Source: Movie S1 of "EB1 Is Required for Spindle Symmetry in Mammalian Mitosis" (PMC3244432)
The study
The authors microinject monoclonal antibodies against the microtubule plus-end protein EB1 or its binding partner APC, or an EB1 protein fragment, into living NRK-52E cells (normal rat kidney epithelium, which stay flat in mitosis) and follow division by time-lapse imaging.

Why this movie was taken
It is the control. The cell was injected with 4 U, a non-specific mouse IgG, mixed with Alexa 594-dextran to confirm injection. Target cells were chosen in prophase, before any sign of nuclear envelope breakdown, in a confluent culture on a heated stage. Imaging is phase contrast, in greyscale, with no fluorescent marker shown; condensed chromosomes can be followed by their contrast. Single panel, 125 frames; stated interval 30 s, so about 62 min if no frames were dropped. The film was cropped and compressed. No clock or scale bar is visible in the two frames checked.

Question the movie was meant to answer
How do the chromosomes and the cell surface behave over time in a mitotic cell injected with a control antibody?

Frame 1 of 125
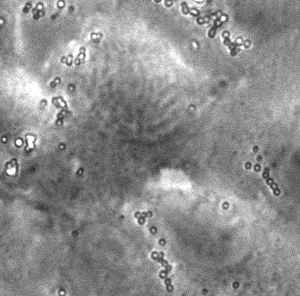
The cell in the middle of this confluent kidney epithelium is at an early stage of mitosis. A dark, mottled mass with short rod-like streaks fills its centre, probably condensed chromosomes, though elongated organelles such as mitochondria could contribute to the streaks at its flank. I cannot trace a nuclear envelope around this mass or see a metaphase plate, so late prophase or early prometaphase fits best; the unlabelled contrast cannot settle which. The small refractile granules, some in chains, are probably vesicles or lipid droplets.

Normally, once the envelope breaks down, spindle microtubules capture kinetochores and move chromosomes to the equator. When all are properly attached, the spindle checkpoint is satisfied, cohesin is cleaved and sister chromatids separate. The spindle then directs RhoA-driven actomyosin to assemble an equatorial furrow. EB1 tracks growing microtubule plus ends and recruits partners including APC, so it could influence spindle positioning, chromosome alignment and signals to the cortex.

This cell received non-specific IgG, so its microtubule machinery should be intact. It tests whether injection and imaging alone disturb division, and sets the baseline for chromosome movement and cortical behaviour. No furrow or obvious blebbing is visible yet; the cell remains flat against its neighbours.

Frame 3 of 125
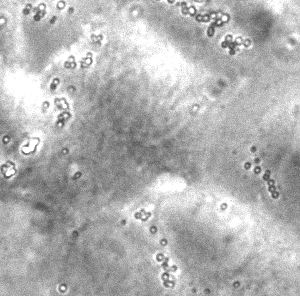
The cell has not visibly advanced in this minute of filming and remains in late prophase or early prometaphase. Its dark, mottled centre has neither gathered into a plate nor split. The individual streaks are harder to follow now, but the whole field has brightened and lost contrast, so this is not evidence that chromosomes have decondensed or moved. If the envelope has already broken down, microtubules are probably still making and correcting kinetochore attachments, which this contrast cannot show.

The small granules do move. Neighbours within a cluster change places over about 30 to 60 s, while most clusters keep their positions around the cell and in the adjoining cells. If they are intracellular vesicles or droplets, this suggests local jostling in crowded cytoplasm, perhaps with short motor-driven steps, rather than directed transport.

The bright border zones around the cell broaden with the general brightening, so they do not establish mitotic rounding. I see no clear blebbing or furrow, as expected before anaphase.

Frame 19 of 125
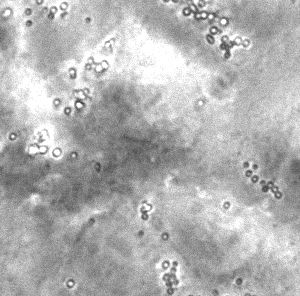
The cell is still short of anaphase after about 8 minutes, but its contents are reorganising. The dark central material now has a sharper edge against the bright zone above it, and short dark lines appear near its middle in the last 1.5 minutes or so. These could be condensed chromosomes coming into alignment as kinetochore microtubules pull and push them. They are too faint and scattered to call a metaphase plate, and a focus change could also reveal them.

The granules along one flank shift gradually toward the cell centre, while the large chains on the opposite side barely move, so this is not simple stage drift. The flank is probably drawing inward, as expected if cortical actomyosin tightens and adhesions loosen in early mitosis; pushing by neighbouring cells is an alternative. One refractile cluster on that side loosens and releases a round granule, which fits weak clustering rather than fusion. No furrow or clear blebbing is visible.

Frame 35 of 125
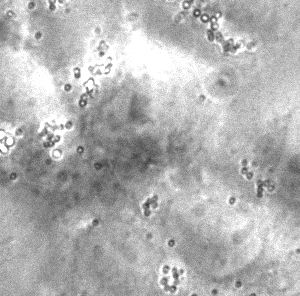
The chromosomes are probably gathering at the spindle equator, about 17 minutes in. The short dark lines seen earlier give way from about 11 to 13 minutes to a dark patch beside the denser central region, and this sharpens into a short bar by 15.5 to 17 minutes. Paler cytoplasm lies on both sides of it, where the two half-spindles would be. A metaphase plate assembling and seen edge-on fits best, with kinetochore microtubules holding chromosomes between opposite poles; a nucleolus or another dense organelle could still look like this. The bar stays single and is not splitting into two sets. The broader dense region nearer one margin is probably thick, organelle-rich cytoplasm.

Granules on the flank that was moving inward creep further the same way, and another refractile cluster enters the field behind them by about 13 minutes. Material farther out is therefore moving too, which strengthens the alternative that neighbouring cells are pushing or shifting, rather than this cell's cortex alone retracting. Clusters elsewhere mostly rearrange locally. No furrow or clear blebbing is visible, so the control surface remains quiet.

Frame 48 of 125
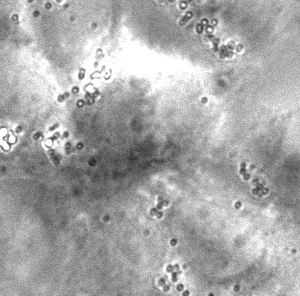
The cell is probably in metaphase, with its chromosomes held in a ragged line, about 23.5 minutes in. The dark bar stays at almost the same place between its two paler flanks, while its shape keeps changing: it lengthens toward the denser region near one margin, breaks into blobs and briefly fades around 22.5 minutes. Chromosomes that oscillate on their kinetochore microtubules would do this, although small focus changes could add to it. Sister sets would move apart, and these do not, so anaphase has not begun. In other cells the spindle checkpoint holds them here until every kinetochore is attached; this contrast cannot show attachment. A nucleolus remains possible, but a line of several blobs fits it less well.

The inward creep of the flank granules has stopped and slightly reversed, so it is not sustained retraction. One granule pair leaves its cluster, travels along the cell margin and reaches the next chain in about 4 minutes, while another pair turns over and back. Such tumbling suggests loosely held particles, which makes the granules poor markers of cortical movement. No furrow or blebbing is visible.

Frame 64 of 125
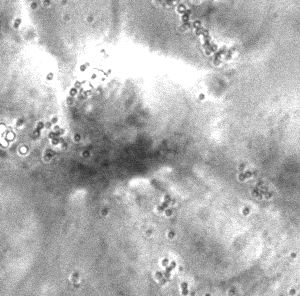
The cell is probably thickening and drawing in along one margin, the first sustained surface change so far. A small bright spot at that margin grows from about 25 to 28 minutes into a broad crescent curving into the cell. A second forms farther along the same edge a few minutes later, while the adjoining cytoplasm darkens. In phase contrast, bright halos beside dark material fit a steeper, thicker edge. Scalloped bays would fit a contractile cortex pulling inward between remaining adhesions, although low blebs, a neighbour's movement or a focus change could contribute. The opposite edge also looks streaky and finger-like by the end, perhaps folds or retracting processes.

The chromosomes probably stay aligned meanwhile. The dark bar persists as an irregular line of beads running across the cell toward the drawn-in margin, and single beads shift and change outline within it. That fits a metaphase plate with chromosomes still oscillating. The first bay lies roughly level with one end of this line, so the margin is drawing in near the cell's future equator if the line is the plate. I see no separation of the beads into two sets and no equatorial furrow at about 31.5 minutes.

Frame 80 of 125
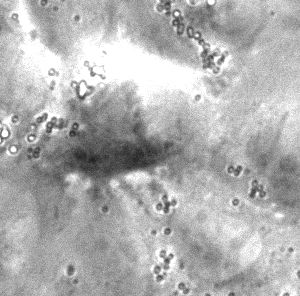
The cell goes on drawing in and thickening along one margin, then holds that shape. From about 31.5 to 37 minutes the two pale bays widen into rounded scallops with a dark strut between them, while the cytoplasm behind darkens into a compact, sharply edged band. This fits cortical tension pulling membrane between points still held by adhesions. From about 37 to 39.5 minutes the edge stops advancing. Dark mottling appears within one bay, perhaps membrane ruffling or a neighbour's lamella, but the bay does not shrink. The bays have lasted over 10 minutes, and typical blebs in other cells swell and retract in a minute or two, so blebbing now looks less likely.

The chromosomes probably remain in metaphase. The irregular dark line still crosses the cell between its paler flanks and runs down to the band, without widening or dividing. Two denser regions stand out within the band itself, but they keep their places along the margin and are more likely thick cytoplasm than sister chromosome sets. No furrow cuts between them.

Two flank granules drift together and stay touching, again suggesting loose, sticky particles.

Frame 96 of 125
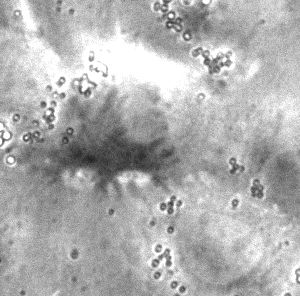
The cell enters anaphase at the end of this interval: the single chromosome line parts into two between about 45.5 and 46.5 minutes. Until then the line keeps its place. It then becomes two thin dark lines, one on each side of a smooth, pale zone, and by 47.5 minutes the gap is clear. Sister sets being pulled toward opposite poles fit this speed and geometry. The pale zone is probably the spindle midzone, from which larger organelles are excluded. In other cells this step follows silencing of the spindle checkpoint and cleavage of cohesin, neither of which this contrast reports. If the earlier line was the plate, the cell spent roughly half an hour in metaphase.

The drawn-in margin holds meanwhile. The two pale bays persist, the nearer one to the equator shrinking somewhat, and the dark strut between them frays into several short fingers from about 43.5 minutes. Retraction fibres or ruffles under cortical tension could look like this, and bays lasting about 20 minutes make ordinary blebs still less likely. The band behind them becomes paler and less sharply edged, which fits modest spreading or thinning, though focus could contribute. No furrow is advancing yet.

Flank granules line up into a chain, then scatter, again suggesting loose particles.

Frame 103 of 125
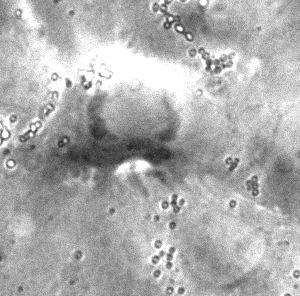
The cell is in anaphase, and its two chromosome sets move apart quickly. From about 47.5 to 51 minutes the distance between the two dark arcs grows by roughly 60%, and they thicken and sharpen as the smooth, pale midzone widens between them. Both sets have moved similar distances from the former plate, so separation is orderly and fairly symmetrical. Shortening kinetochore fibres and sliding apart of the spindle halves probably both contribute; the poles are not visible, so the two cannot be told apart. Separation is already slowing toward the end. A dark band of cytoplasm still runs beneath the midzone along the drawn-in margin, and it is not part of either chromosome set.

The cortex begins to answer about 3 minutes after the sets part. One pale bay, roughly midway between the arcs and in line with the former plate, sharpens into a bright crescent whose inner edge starts moving inward from about 48.5 to 49 minutes, while the other bay fades. This is probably the first furrow ingression, on one side only. Oblique strands trailing from the crescent could be retraction fibres. The cell is not yet divided, and no obvious blebs appear near the poles.

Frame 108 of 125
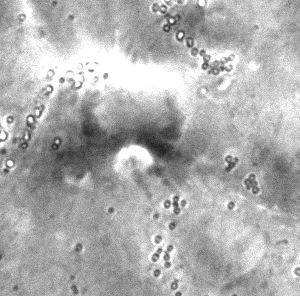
The cell is in late anaphase and beginning cytokinesis, with a furrow cutting in from one side. From about 51 to 53.5 minutes the bright crescent deepens steadily into a rounded notch, pushing up and bending the dark cytoplasmic band, and its tip points between the two chromosome sets. The sets separate a little more, by roughly a seventh, so the midzone lengthens between them while it narrows across.

In other animal cells, midzone and astral microtubules give the positional cues, and Ect2 activates RhoA at the equator, where actomyosin contracts (PMC2680336); that is probably happening here. The opposite margin also flattens and moves slightly inward, but shows no clear notch. One-sided ingression could arise because attachments resist unevenly: in HeLa and MDCK cells, substrate adhesions and cell-cell contacts influence which side of the furrow advances (PMC4949487). The bay may have marked a pre-existing indentation that the furrow adopted. No obvious blebs appear near the poles.

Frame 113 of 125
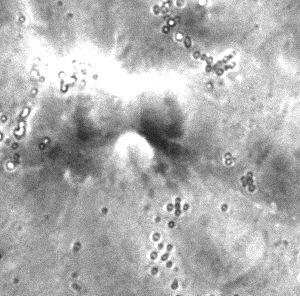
The furrow is now clearly cutting the cell in two. From about 53.5 to 56 minutes the notch advances steadily, while the opposite margin edges inward only slightly, so the cytoplasm connecting the two halves narrows by roughly half. The dark band that ran across the notch thins at its tip, as expected if a contracting actomyosin ring squeezes cytoplasm and organelles out of the equator.

The two dark arcs part only slightly further, by about a tenth, so most chromosome separation is probably over and the furrow now dominates. The half nearer the granule chain becomes paler, and its flank granules move outward well beyond the slight drift elsewhere. That daughter is probably elongating and starting to respread, perhaps helped by cytoplasm displaced from the furrow. The other half stays dark and compact, suggesting it remains thicker. Neither pole shows obvious blebbing, so the control surface stays fairly quiet away from the furrow.

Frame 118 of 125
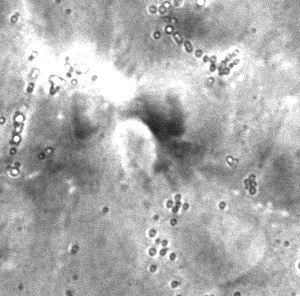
The cell is now furrowing from both sides. Between about 56 and 58.5 minutes the original notch keeps advancing, and the opposite margin, which had only edged inward, becomes a blunt wedge pointing at it. The cytoplasm joining the daughters narrows by well over half and pales, but a bridge remains, so abscission has not occurred. Actomyosin is probably still contracting around the equator, with the second side yielding late as its attachments give way.

The dark arcs keep nearly the same spacing, so chromosome separation has essentially stopped while the furrow continues.

Grey material now fills the notch behind its bright rim. A neighbour's thin lamella, or the daughters' own, could be spreading into the gap, though the halo simply following the edge inward would look similar. The paler daughter and its flank granules shift slightly farther outward, consistent with respreading, while its sister stays dark and compact. I see no obvious polar blebbing.

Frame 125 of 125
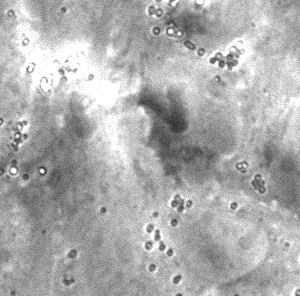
The furrow has almost finished closing, and the daughters begin to flatten. From about 58.5 to 60 minutes the notch advances a little further. The connection then shrinks to a faint grey strand, probably a narrow intercellular bridge around compacted midzone microtubules; abscission is not visible.

The bright halo around the notch then breaks up and fades as grey material occupies the gap. This supports thin lamellae spreading there over a halo simply following the edge, though their owner remains unclear and slight defocus may contribute. The darker daughter's compact part becomes somewhat paler, and nearby granules shift outward, so it too is probably starting to respread. A thin spike at its furrow edge around 61 minutes could be a retraction fibre. The chromatin regions stay almost the same distance apart and are less sharply outlined than before, so neither further separation nor reforming nuclei can be made out.

The control cell therefore progresses from anaphase onset to near-complete furrowing in roughly 14 minutes, without obvious polar blebbing. Injection and imaging did not prevent division.

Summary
A dividing cell condenses its chromosomes, aligns them on a spindle and separates them. The spindle then tells cortical actomyosin where to constrict. This injected kidney cell begins in apparent late prophase or early prometaphase. From about 11 to 17 minutes its chromosomes gather into a single dark, ragged line, best read as a metaphase plate seen edge-on, and the line keeps its place for about half an hour. From about 25 to 37 minutes one margin draws in, forming pale bays beside a compact dark band of cytoplasm, probably through cortical tension between remaining adhesions. The line splits at about 46 minutes, and the two sister sets move apart by similar distances across a clear midzone. Furrowing starts about 3 minutes later from one side, in line with the former plate, and the opposite margin joins in clearly by 56 to 58.5 minutes. Chromosome separation has nearly stopped by then. By about 60 minutes only a faint strand joins the daughters, which begin respreading. Abscission is not seen. RhoA-driven contraction is the known mechanism elsewhere; this film does not show it.

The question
The movie answers it for anaphase and the late surface, and partly for earlier chromosome behaviour. Chromosomes align between roughly frames 22 and 35 and stay in one line to about frame 92. The plate's full length and tightness are hard to judge, because unlabelled chromosomes blend with other dark material, and envelope breakdown cannot be timed. Anaphase begins at frames 92 to 94; the sets separate quickly to about frame 103, then slow and hold nearly steady while the furrow closes (frames 108 to 121). The surface shows prolonged indentation along one margin (from about frame 51), then a single furrow that starts one-sided and nearly closes, with no obvious polar blebbing and early respreading (frames 113 to 125). In the films of cells injected with antibodies against EB1 or APC that I compared, dark rounded blebs are plain at the same stages. One control cell shows that IgG injection and imaging can permit orderly division; how often each outcome occurs needs more cells.

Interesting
1. The furrow grows from a margin already indented for over 20 minutes, at a bay level with the metaphase plate. Adhesion geometry or local cortical tension might bias where ingression starts. I am fairly sure of the continuity and unsure of the cause. Imaging myosin II, active RhoA and paxillin together, or dividing cells on micropatterns, would test it.

2. The daughters differ: the one beside the granule chain pales and moves outward first, while its sister stays compact until near the end, although the chromosomes had separated evenly at first. Uneven adhesion or cytoplasm flow during furrowing could explain this. I am fairly sure of the difference in contrast, less so that it reflects thickness. Volume or height imaging plus traction-force microscopy would help.

3. The uniform round granules form chains, tumble and swap partners across several cells. Similar granules ring the nuclei of cells in other films of this set, which favours vesicles or lipid droplets inside the cells, though loose particles on the surface are not excluded. I am moderately sure they are loosely held and unsure of their identity. Washing, lipid and endosome dyes, and confocal depth sections would distinguish these.

